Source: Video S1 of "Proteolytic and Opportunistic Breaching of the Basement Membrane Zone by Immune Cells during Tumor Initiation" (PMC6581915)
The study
The authors use live confocal imaging and electron microscopy in translucent zebrafish larvae to study how immune cells in the skin relate to the matrix barrier beneath the epidermis when some epidermal cells express the oncogene HRAS-G12V (pre-neoplastic cells).

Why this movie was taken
It is a live view of the collagen I layer, just beneath the basement membrane, beside a pre-neoplastic clone in the superficial epidermis. The larva is 5 days old, 72 h after HRAS-G12V induction with 4-hydroxytamoxifen. Green is collagen I-GFP, made by basal epidermal cells. Red is mCherry, carried by both macrophages (mpeg1 promoter) and HRAS-G12V cells, so colour alone does not separate them. Single panel, shown as a 3D rendering; the paper does not explain the orange areas. Scale bar 10 µm. The printed clock runs 0:00.000 to 0:28.000 over 29 frames, apparently one unit per frame; the paper gives times for the matching stills in minutes, so the real interval is unsure.

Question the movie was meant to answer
How do macrophages near a pre-neoplastic clone move relative to the collagen I layer, and does the layer's appearance change over time?

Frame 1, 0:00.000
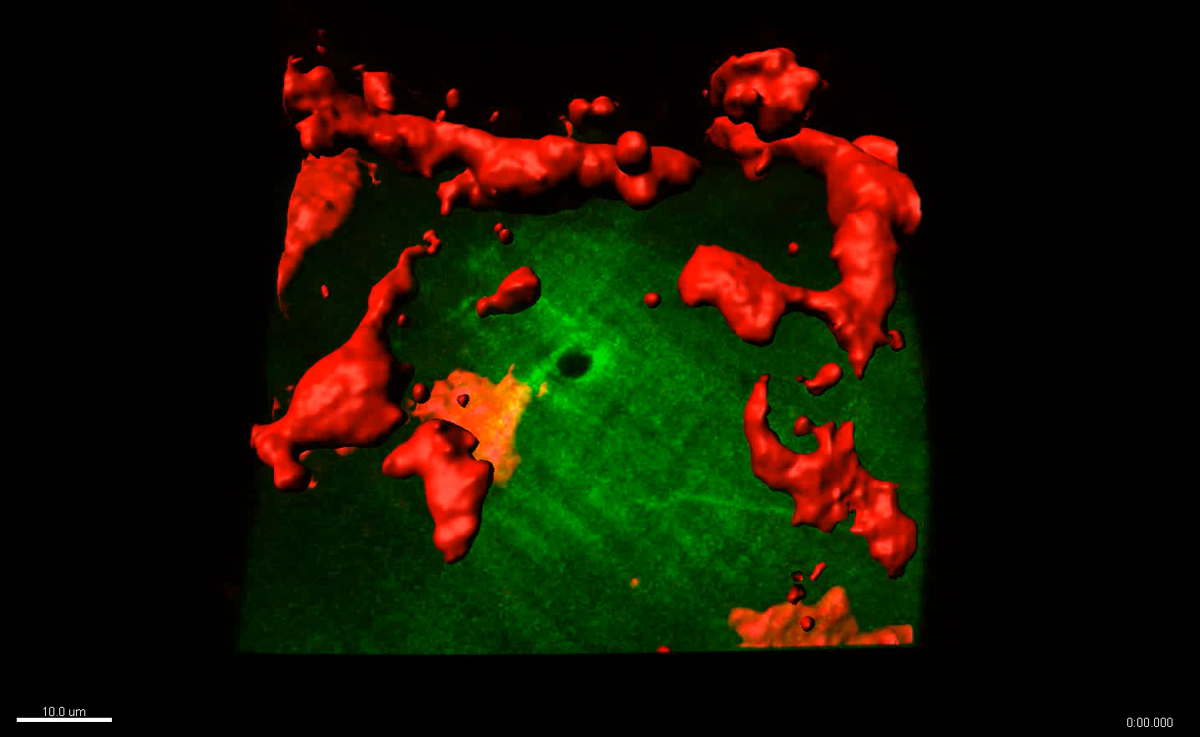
The larval epidermis is two cells thick, with superficial cells over basal cells. Beneath its basement membrane lies a thin collagen I mat, which at this age the basal cells secrete themselves. In zebrafish larvae generally, these fibres stack in crossed, plywood-like layers that stiffen the skin and separate epidermis from deeper tissue. A macrophage called to a HRAS-G12V clone from below must therefore breach the mat by digestion or force, or find an existing opening. The movie can test how macrophages use the mat and whether it changes.

The collagen I-GFP sheet is largely continuous, with faint crossing striations that fit the layered weave, but one sharp oval gap, roughly 3 to 4 µm across, interrupts it. Brighter collagen beside the gap could be displaced or bundled fibres, or a fold. No cell visibly fills the gap, so this frame cannot show what made it. The branched, elongated mCherry bodies nearby have macrophage-like shapes, though HRAS-G12V cells carry the same label. One flattened body reaches almost to the gap, and its blended mCherry and collagen signal probably means it lies in or beneath the sheet, seen through it. Small rounded mCherry bodies could be cell fragments or tips of thin processes.

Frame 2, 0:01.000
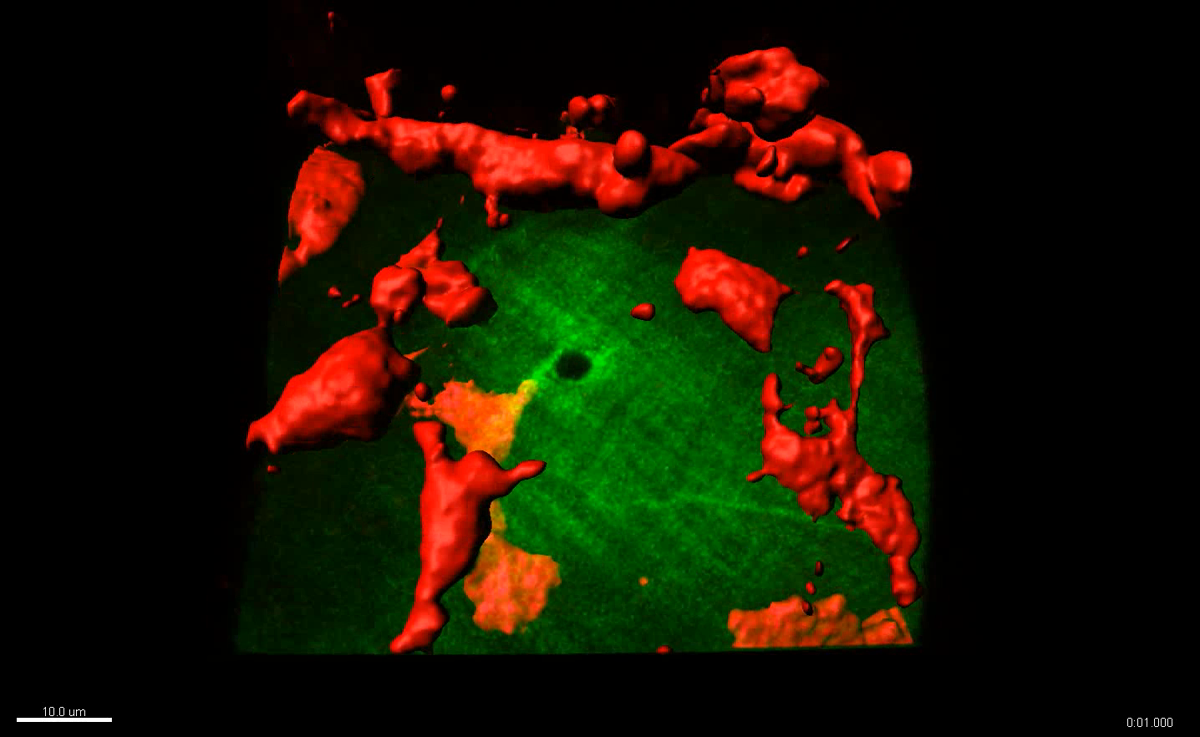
The mCherry cells remodel quickly while the collagen mat holds still, as expected of motile cells crawling over a stable, crosslinked matrix. The cell beside the flattened body stretches from roughly 15 to 24 µm and pushes out a side arm, probably by actin-driven protrusion. Its neighbour loses the long process it had, and lobes now sit beyond a thin neck. Such rapid reshaping favours macrophages over epidermal clone cells, though the shared label leaves identity open.

The flattened body narrows into a blunt tip pointing along the brighter collagen toward the gap, but the tip stops short of it. A second flattened patch, about 10 µm across, appears with a thin neck running toward the first. This could be one cell spreading along the sheet's far side, or a second cell arriving. The gap keeps its size and place with no cell visible in it, so this step shows neither passage nor active digestion.

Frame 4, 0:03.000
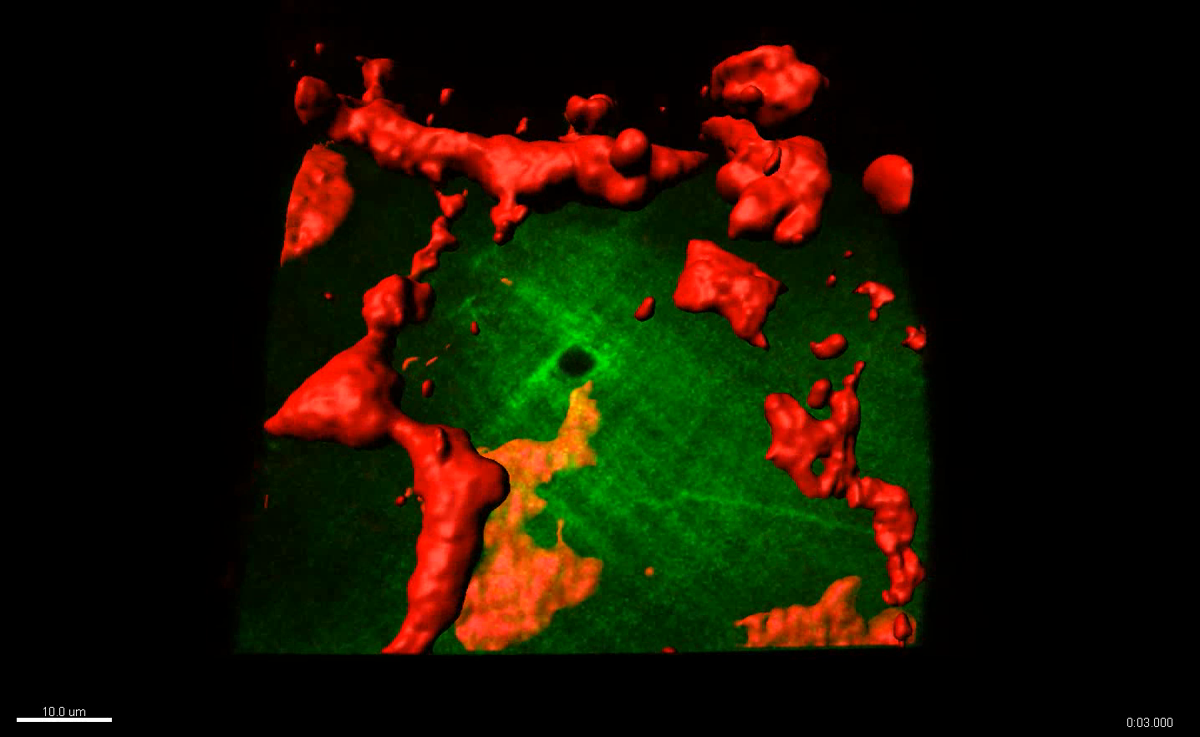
The flattened mCherry cell is probing the region around the gap, extending and withdrawing as it goes. It first pulls its blunt tip back from the gap, then sends out a new arm about 6 µm long within one clock unit, ending roughly 1 µm or less from the rim. Rapid extension suggests actin-driven protrusion, but does not show whether the gap attracts the cell or it is simply patrolling nearby. The new arm approaches off the brighter collagen, so this tract is not its only route.

The two flattened patches now form one broad body, favouring a single spreading macrophage, although two touching cells remain possible. The collagen it uncovers looks continuous, so its contact left no visible breach. The gap itself stays open and essentially unchanged.

Meanwhile, the elongated cell loses its side arm and meets its neighbour through a narrow bridge; the surface rendering cannot distinguish contact from close apposition.

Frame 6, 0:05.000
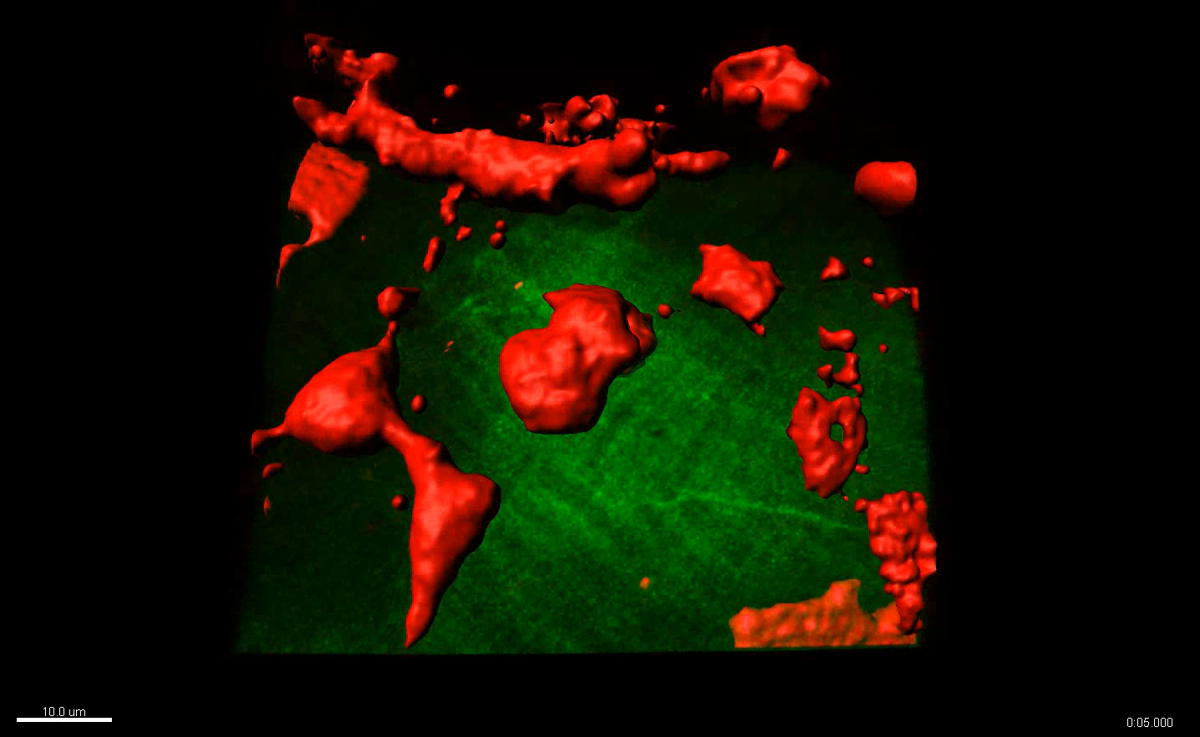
The macrophage probably squeezes through the collagen mat by way of the existing gap. Within one clock unit a rounded body bulges out over the gap, while a blended-signal tail still lies across the sheet and leads up to it. Small blended slivers also show at the body's other edges, so the cell seems to straddle the mat. One unit later the blended signal is almost gone and the body, now larger at roughly 16 µm long, sits on the viewer's side. This transfer supports the earlier reading that the flattened cell lay beneath the sheet, and the arm beside the rim now looks like the start of passage. One cell withdrawing below as another arrives above is a less likely alternative.

The cell is far wider than the 3 to 4 µm gap, so its body and nucleus probably deformed, perhaps pushed by rear actomyosin contraction. Using a ready-made hole would avoid digesting new matrix; the collagen where its tail lay looks continuous. The cell now hides the gap, so any widening is unknown. The viewing side is not stated, so passage toward the epidermis remains unconfirmed.

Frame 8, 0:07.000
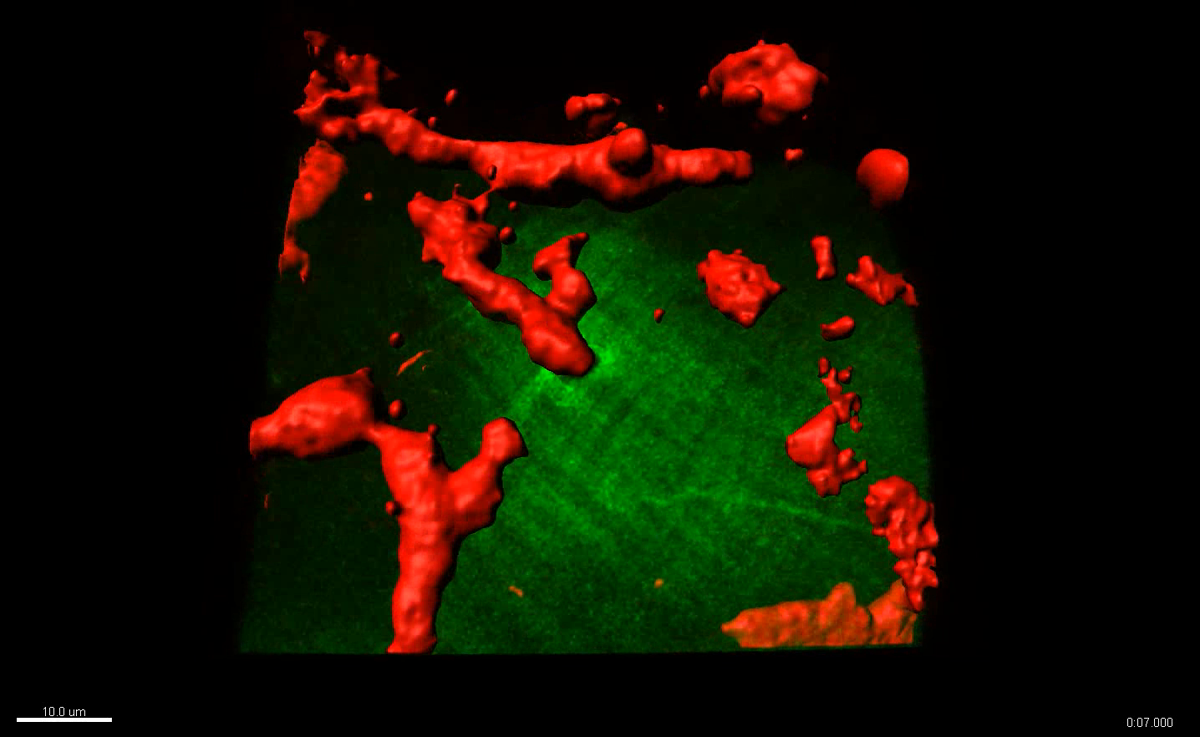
Having come through the mat, the macrophage spreads over the collagen and polarises away from the crossing site. Its rounded body first becomes lobed and sends out a narrow process, then within one clock unit stretches into a column about 26 µm long and roughly 5 µm wide, with a ragged front and a short side branch. The front nearly meets the long mCherry cell nearby, but contact is unproven. Actin-driven protrusion probably pulls the cell out along the matrix.

The trailing end remains beside the brighter collagen that bordered the gap. The newly uncovered mat looks continuous and shows no hole, so the gap probably still lies beneath the cell. Part of the rear could even remain in the opening, so the earlier claim that the whole cell had come through was too firm. Widening or closure remains untestable.

The neighbouring elongated cell also grows a new side arm of about 8 µm, while its partner loses its long process, so active reshaping is not confined to the crossing macrophage.

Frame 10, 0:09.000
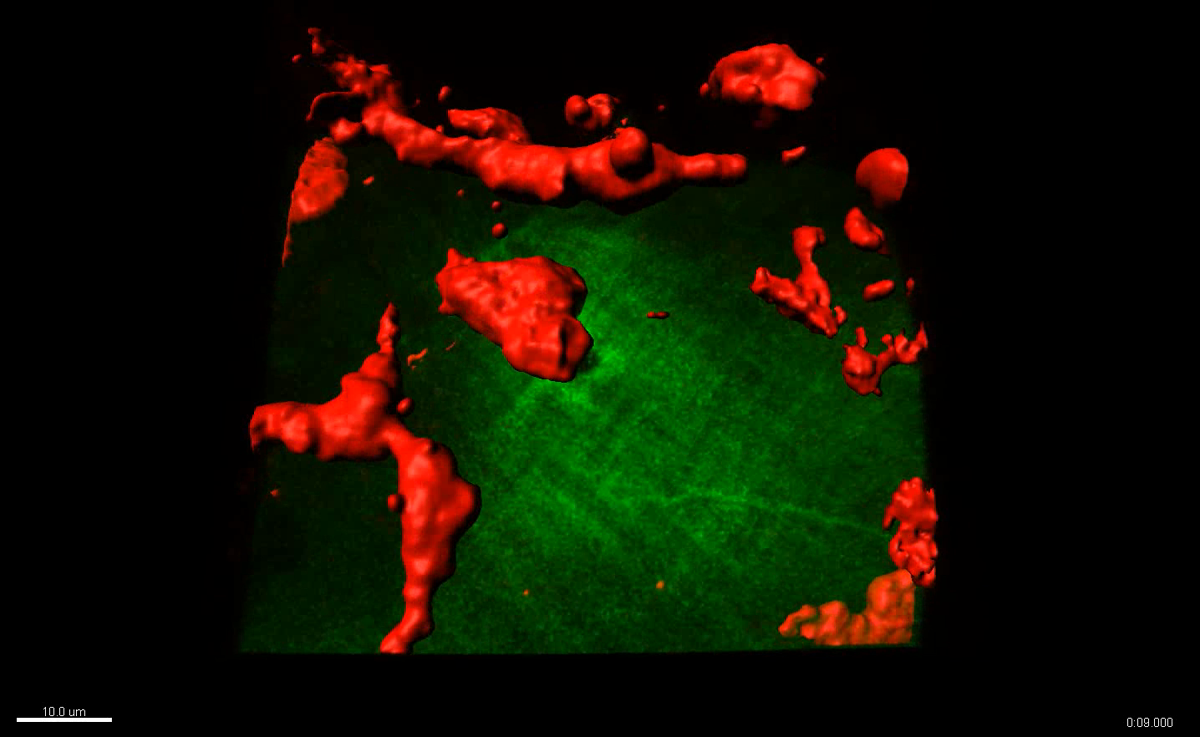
The macrophage clears the gap completely, then returns to it, so crossing the mat does not commit it to leaving. First the column shifts toward the long mCherry cell, where the two surfaces merge or touch, and its rear sits about 4 to 5 µm from the rim. One unit later it has pulled back into a broad body roughly 16 by 14 µm, separated from that neighbour and covering most of the gap. No blended-signal portion shows, so it probably stays on the viewer's side; it may be revisiting the opening or re-entering it.

While exposed, the gap appears empty, supporting complete passage and settling the doubt about a rear left inside. Its area is unchanged at about 7 µm², so the cell did not lastingly widen it, though brief elastic stretching remains possible. Its shape did change: the oval's long axis has tilted by roughly 25°, and a bright collagen strand now runs along one rim. The fibres at the edge were probably dragged or tensioned during the passage, although the change itself happened out of sight under the cell.

The elongated cell's side arm thins to a thread ending in a forked tip, then disappears, while its partner keeps a new process: more exploratory reshaping.

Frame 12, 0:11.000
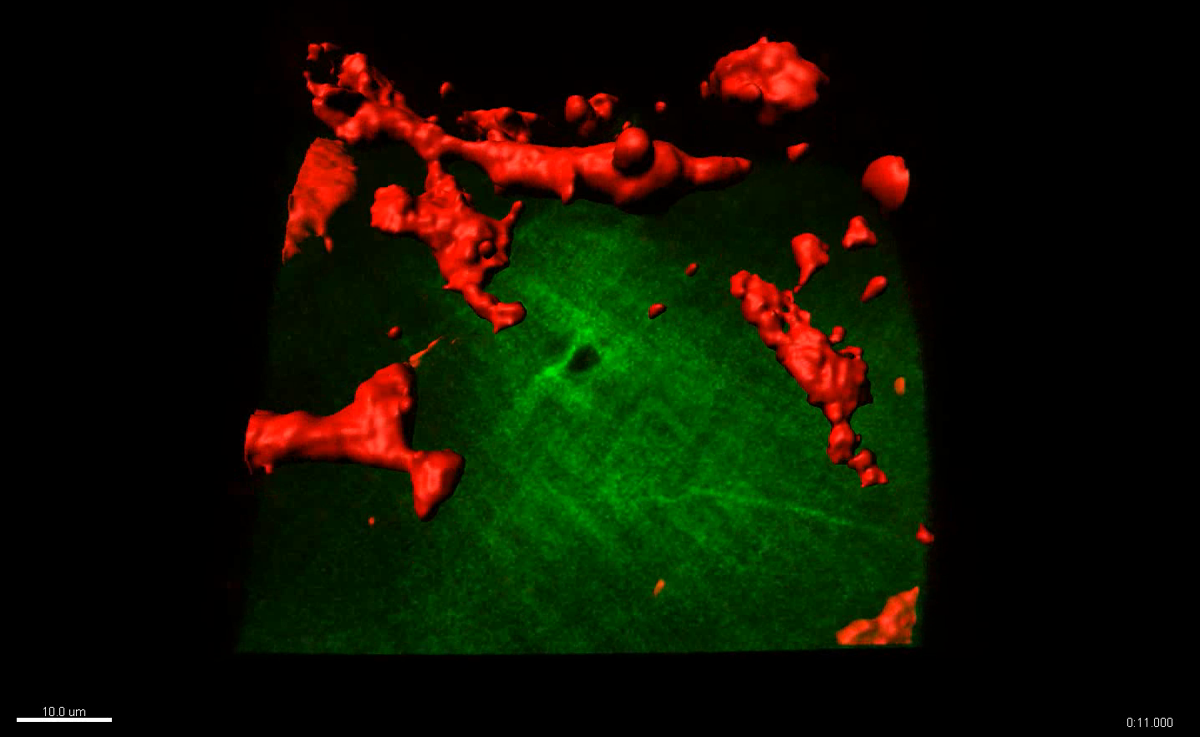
The macrophage leaves the gap again without going back through, so the return at 0:09 was probably surface exploration. It first forms a branched body with one arm reaching past the gap, about 4 µm away. It then draws toward the long mCherry cell, where their surfaces merge or touch, while a trailing process ends about 6 µm from the rim. The gap stays open and empty but is narrower than when last exposed: its area is down from about 7 to 5 µm², mostly across its short axis, now about 2 µm. The bright strand beside it now hugs the rim, so the fibres there may be settling inward under tension after the visit. A fainter dim patch lies across that strand from the gap; this could be locally thin collagen or unevenness in the sheet.

The elongated cell's far lobe shortens from roughly 22 to 7 µm as the adjoining body thickens. This weakens the earlier two-cell reading: one cell may be drawing its contents through the neck by actomyosin contraction, although exit from the rendered volume is possible.

Across the mat, scattered mCherry pieces give way to one elongated body, later with a beaded end, probably another macrophage moving along the sheet.

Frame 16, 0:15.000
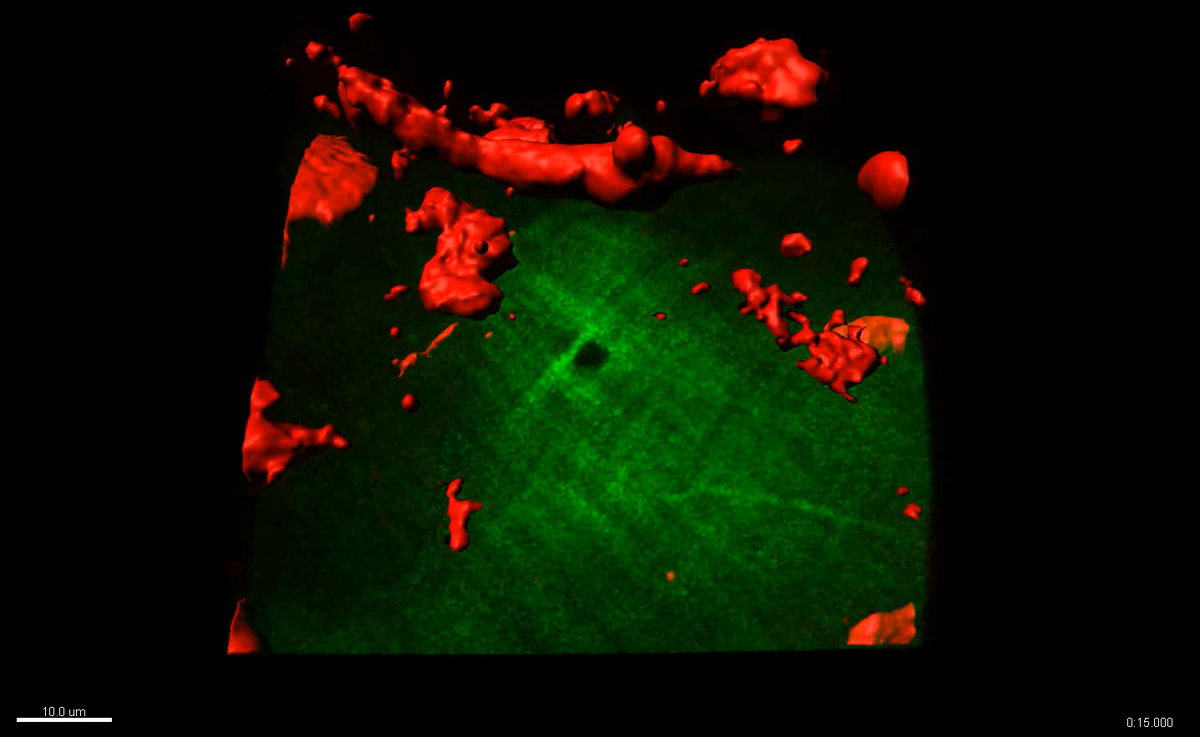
The macrophage keeps patrolling around the opening without re-entering it. From its branched shape it spreads into a broad sheet that reaches the rim, then redistributes into an arm passing alongside the gap. It withdraws over the next two clock units into a compact body about 8 µm away, probably as actomyosin contraction retracts its protrusions. As it leaves, the gap rounds up again, its short axis going from about 2.0 to 2.6 µm and its area back toward 6.5 µm², so the narrowing at 0:11 was reversible. This fits a rim that gives and recoils elastically, though nothing here measures force.

While the macrophage is spread, a thin mCherry strand bridges the space between it and the T-shaped cell, then loses its contact with the T-shaped cell and shortens. The T-shaped cell itself comes apart: its far arm lengthens, its necks thin and break, and the pieces shrink. This could be real fragmentation, but tethers falling below the rendering threshold or parts leaving the volume would look similar.

Across the mat, the elongated body shrinks and becomes lacy while a blended-signal patch appears beside it and persists. That signal probably lies beneath the sheet, but no second gap is visible there, so a separate cell arriving below is as plausible as another crossing.

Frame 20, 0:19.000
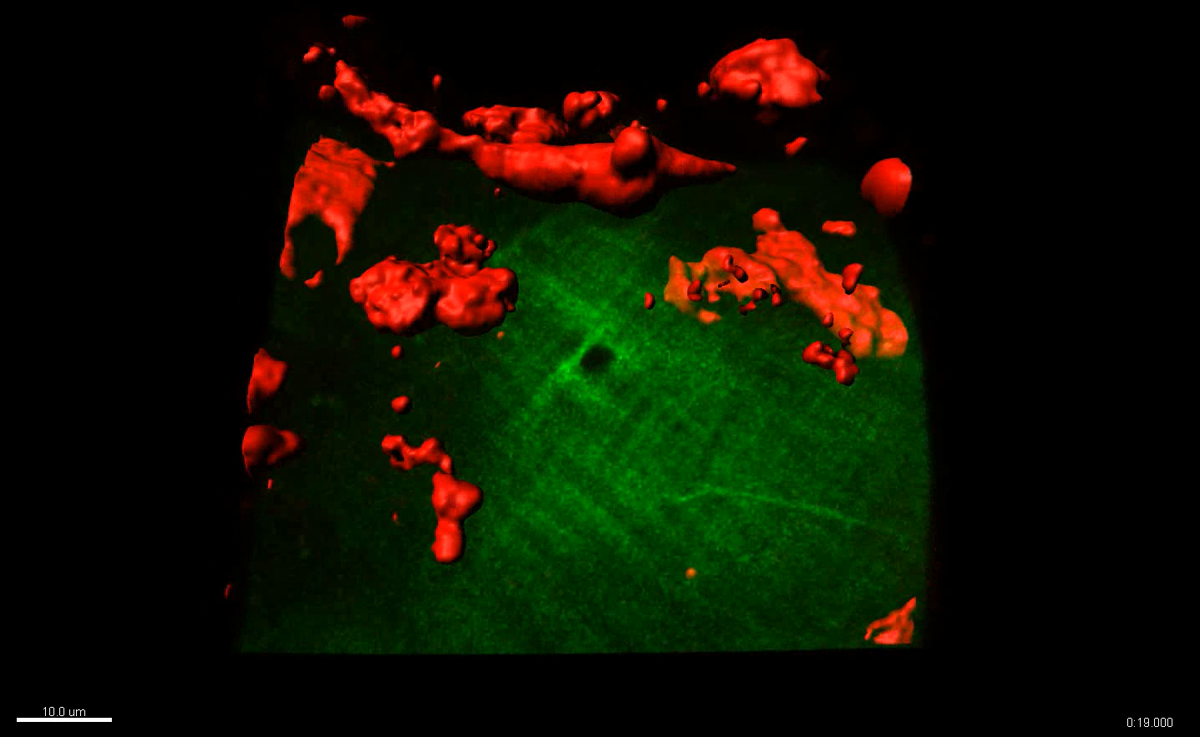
A second cell, probably a macrophage, spreads rapidly beneath the collagen mat. The blended-signal patch across from the gap stays small for two clock units, then becomes a broad column within one, and next extends an arm toward the gap. It now spans about 26 µm, with its leading edge still roughly 9 µm from the rim, so it may be patrolling rather than heading for the opening. The lacy viewer-side body dwindles to fragments over the same place. Passage down through the mat could explain this, but no second hole is visible, and a new cell spreading in below while the first retracts fits equally well.

The macrophage that crossed earlier stays away from the gap, spreading, then gathering into rounded lobes. The gap remains empty and about 3 to 4 µm across, still without clear widening or closure.

A remnant of the T-shaped cell swells, then grows a bent arm, weakening the earlier suggestion of irreversible fragmentation.

